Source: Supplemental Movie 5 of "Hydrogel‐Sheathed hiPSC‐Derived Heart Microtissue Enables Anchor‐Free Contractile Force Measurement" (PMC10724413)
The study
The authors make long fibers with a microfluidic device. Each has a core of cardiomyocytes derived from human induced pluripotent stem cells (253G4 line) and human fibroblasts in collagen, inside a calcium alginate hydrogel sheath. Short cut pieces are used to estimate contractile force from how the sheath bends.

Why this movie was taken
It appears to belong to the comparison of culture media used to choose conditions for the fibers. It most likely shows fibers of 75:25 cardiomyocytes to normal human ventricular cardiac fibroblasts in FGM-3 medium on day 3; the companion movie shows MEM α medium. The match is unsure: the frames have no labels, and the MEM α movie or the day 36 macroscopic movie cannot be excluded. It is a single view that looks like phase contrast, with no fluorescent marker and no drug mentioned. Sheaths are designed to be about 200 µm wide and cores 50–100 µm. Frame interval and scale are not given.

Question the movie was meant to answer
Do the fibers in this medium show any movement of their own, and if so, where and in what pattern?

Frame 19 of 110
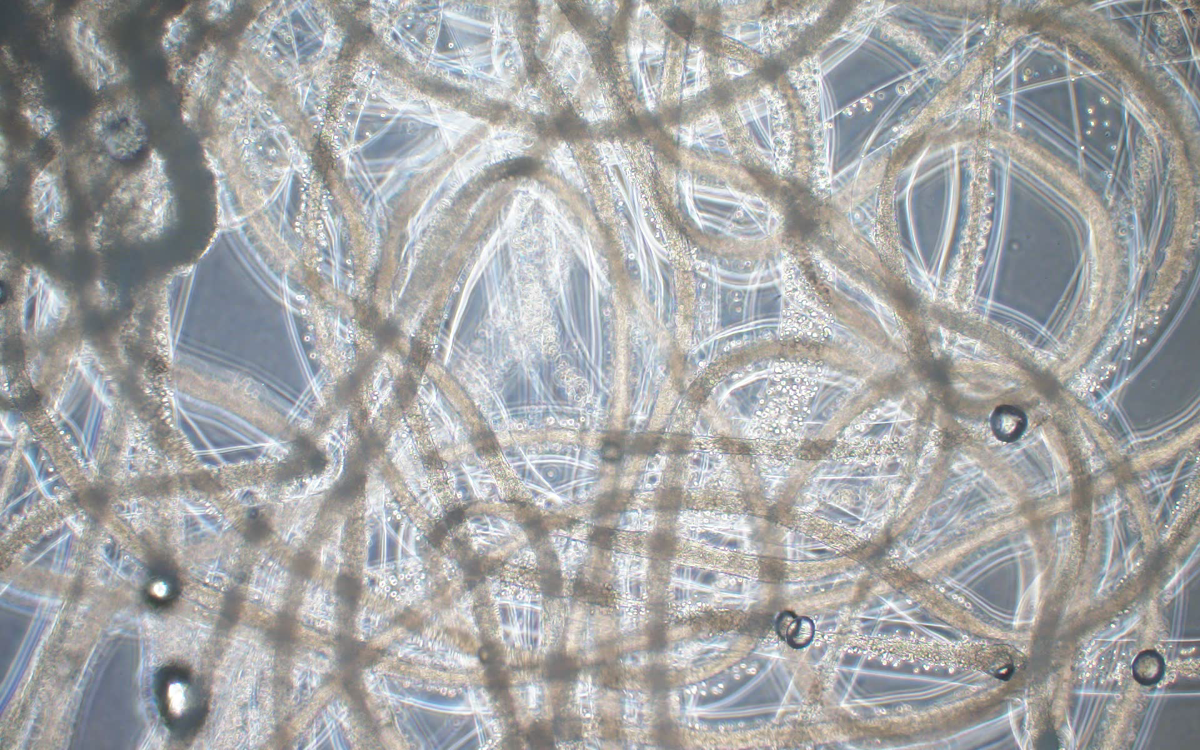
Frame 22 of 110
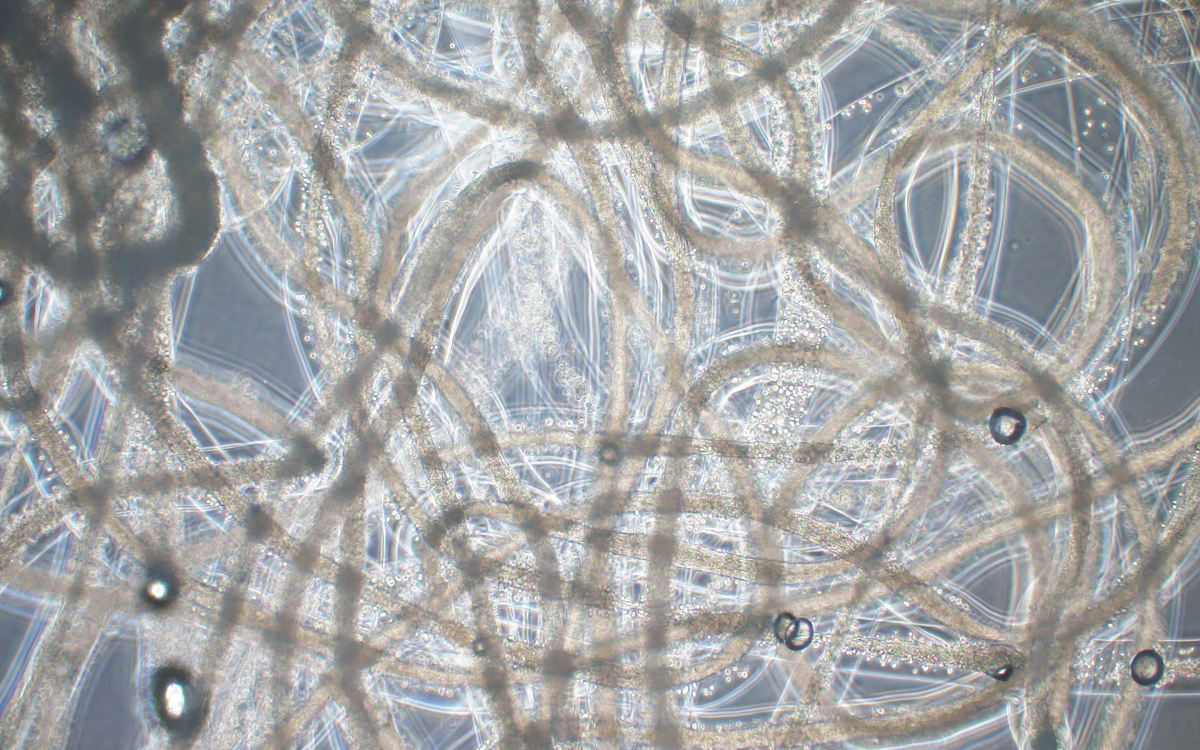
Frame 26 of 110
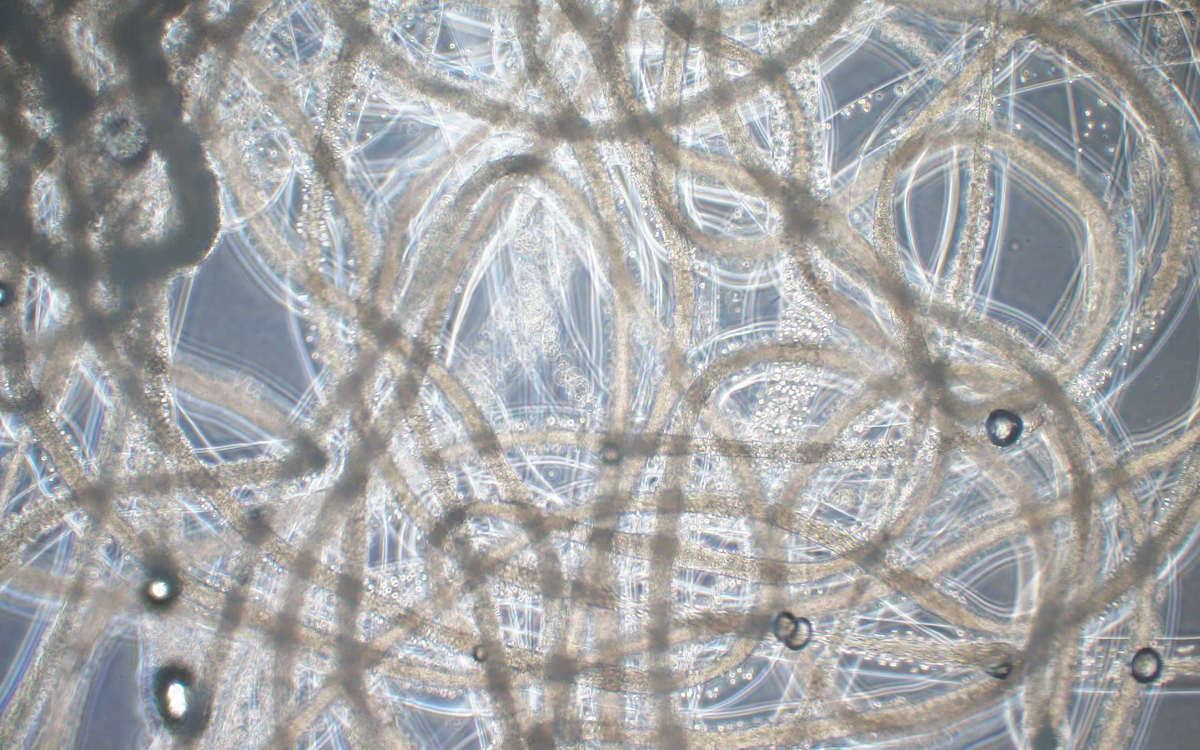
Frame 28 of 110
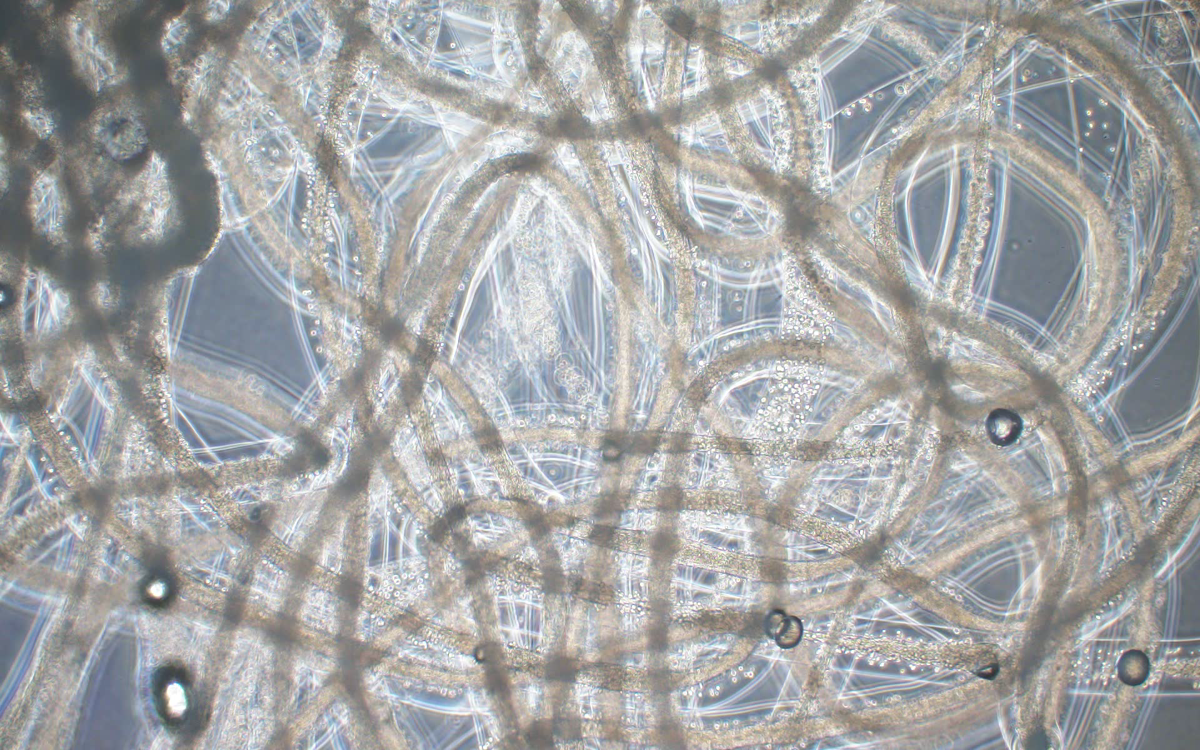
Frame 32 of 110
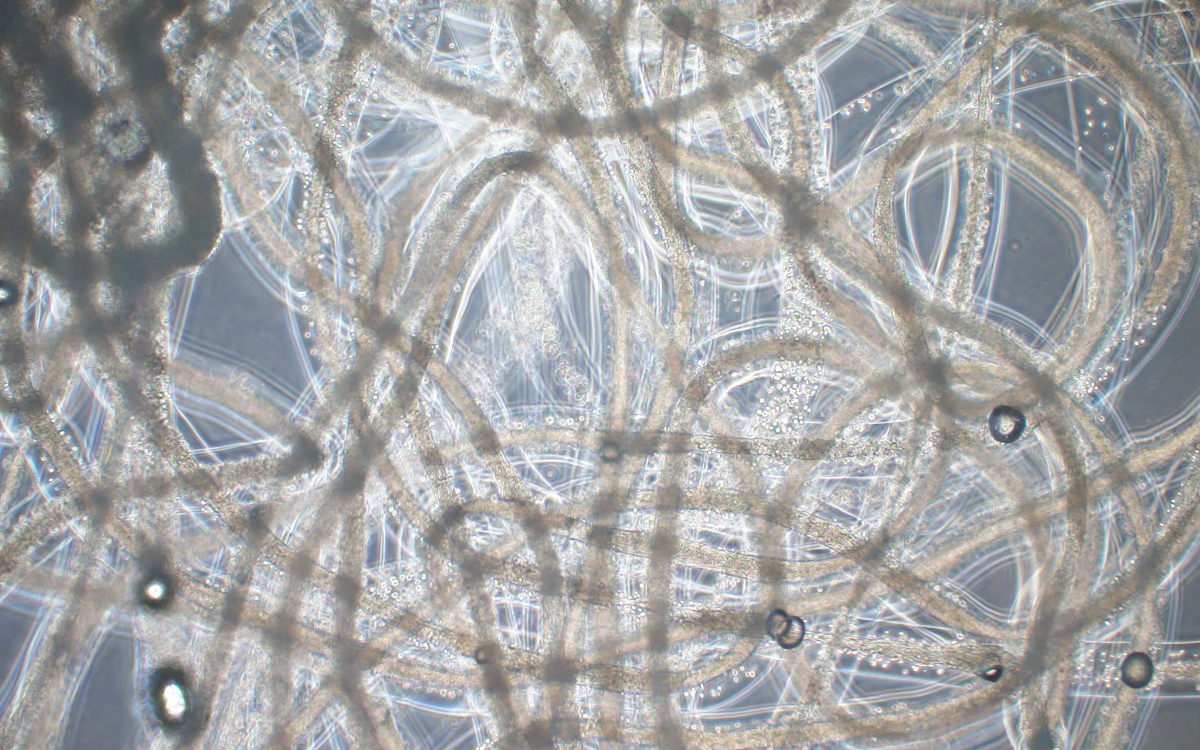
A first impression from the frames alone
Neighbouring sites beat with a constant lag of nearly half a cycle. Seen: the crossing lifts about 13 to 14 frames after each of three loop pulls, and the below-clump cords follow the crossing by about four frames. These lags hold although the loop interval varies from 28 to 31 frames. The loop-to-crossing lag is about twice the half-height duration of a loop pull (six to seven frames) and about 0.45 of a cycle. These ratios do not need the frame interval. Inference: sites a few core widths apart would be expected to activate almost together if excitation took the direct route. Either they are far apart along one coiled core, much of it perhaps out of view, or conduction is very slow, for example because of fibroblasts. The sheath would then insulate adjacent turns and make the coil an electrical delay line. A shared pacemaker or a mechanical relay also fits.

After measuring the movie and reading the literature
Close heart-fiber loops beat in fixed, delayed order
In one short movie of a heap of jelly-coated human heart fibers, a loop and a cord lying close beside it beat almost half a cycle apart with nearly the same delay in all three beats that could be compared, including one beat that came early, while another cord in the same view did not keep step; why the delay exists was not tested.

The claim rests on three beats in one movie, and its cause is untested: no core was traced, no calcium imaged, no fiber cut, and the frame rate is unknown. The only irregular beat also falls in an interval containing a probable recording gap.

What is seen is still clear. A long heart fiber in alginate touches itself only through gel, so adjacent turns need not fire together. The crown of the central loop pulls at frames 18.5, 49.6 and 77.6. The crossing above it lifts at 31.6, 63.2 and 90.4. The lag is 13.1, 13.6 and 12.8 frames in 3 of 3 beats, about 0.44 of a cycle. From crossing to next crown the interval varies more: 18.0, 14.4, 18.2. The third crown beat is about three frames early, and the crossing and a lower-left cord then come early too. This favours a signal passing from crown to crossing, or both from a common source.

Several measurements go against the first reader, or against a simple chain. Three sites below the dark clump move one to two frames after the crown, in 9 of 9 site-beats; the cord that follows the crossing by 4.7-5.0 frames lies at lower left. Only one of three sites on the loop's left limb locks to the crown. The strong lower-right mover slides against the crown by 8.3, 2.5 and 1.2 frames, so the field is not one system. Frames seem to be missing about every 31 frames, with a similar comb in movie s003. No detected gap lies within a crown-to-crossing lag. Event durations suggest equal gaps of about one frame, but direct alignment was not decisive, so two unrelated regular pacemakers remain possible (0.2).

Along the crossing, movement travels about 430 pixels in 0.5 to 1.9 frames, though not smoothly. Crown and crossing are about 110 pixels apart. If the Fig. 3F scale applies, the lag corresponds to roughly one to four centimetres of core at that speed. A long coiled path is therefore the simplest account (0.5). Fibroblast bridges usually delay far less before they block. This remains inference.

The paper says the tissue is 'long-linked and synchronized' and gives no timing. Fig. 3 and Figs S1-S2 are stills. Both other dish movies show more than one rhythm, but neither could test the lag. Travelling waves in human heart-tissue rings are known. What is left as new is a repeated lag between adjacent turns of a sheathed, coiled fiber. Calcium imaging along a traced core, then a cut, would decide.

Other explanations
1. Two regular independent pacemakers of nearly equal period (0.2). For: 3 beats; an unlocked rhythm exists in the same field; an oversized gap at 71-72 would shorten all intervals together and mimic a shared early beat. Against: lag spread 0.8 frame; equal event durations across gaps.
2. Mechanical relay or stretch triggering (0.1). For: cords overlap and much of the field moves passively. Against: passive transmission should be immediate; a long trigger latency would be needed. Untested.
3. Focal slow conduction at fibroblast-rich or broken core (0.15, counted in the shared drive). For: 25% fibroblasts. Against: modelled fibroblast inserts give 18-67 ms before block (PMC5081362), short of 13 frames at usual video rates.
4. Shared upstream pacemaker with unequal branches: not separable from the best account.
5. Passive displacement of the crossing by an unseen cord: possible; it moves the delayed site but leaves a delay to explain.
6. Frame loss creating the lag itself: unlikely, no detected gap lies within any of the 3 lags. Frame loss creating the interval change: not fully excluded.

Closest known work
Nearest opened: PMC7031392, hiPSC-CM tissue rings with travelling action-potential waves. Same: conduction along a long, path-defined human heart tissue sets local timing. Different: closed re-entrant rings imaged by calcium. Left as new: a near-half-cycle lag between adjacent turns of a sheathed, coiled fiber, in 3 beats, with the path unproved.
Source PMC10724413 (opened, passages and supplement): same movie, calls the beating synchronized, gives no lag.
PMC7844414 (opened): conduction 9.1-11.4 cm/s in control monolayers; speed benchmark only.
PMC5081362 (opened): simulated fibroblast inserts delay by 18 and 67 ms; smaller delays, different tissue.
PMC10528042 (opened, passages): iPSC-CM fibrin fibers meant to bridge atrioventricular block, synchronized beating; no propagation delay in the passages.
A metre-long cell-fiber paper from the Onoe group is recalled from memory; a check did not find it and it may already show propagation.

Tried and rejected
Single-frequency phase maps: ambiguous, because motion sign flips phase by half a cycle; replaced by event times. ICA: separated arc, crown and lower movers but gave mixed components and no better timing. Gap sizing by template alignment: contaminated by neighbouring beats, not decisive. Day 36 phase maps: cannot resolve a half-cycle lag. s003 event lists: two to six events per site, mixed movements, no lag test possible. Frame 1 differs sharply from frame 2 and was left out of event detection. Core tracing was not attempted because of overlap.

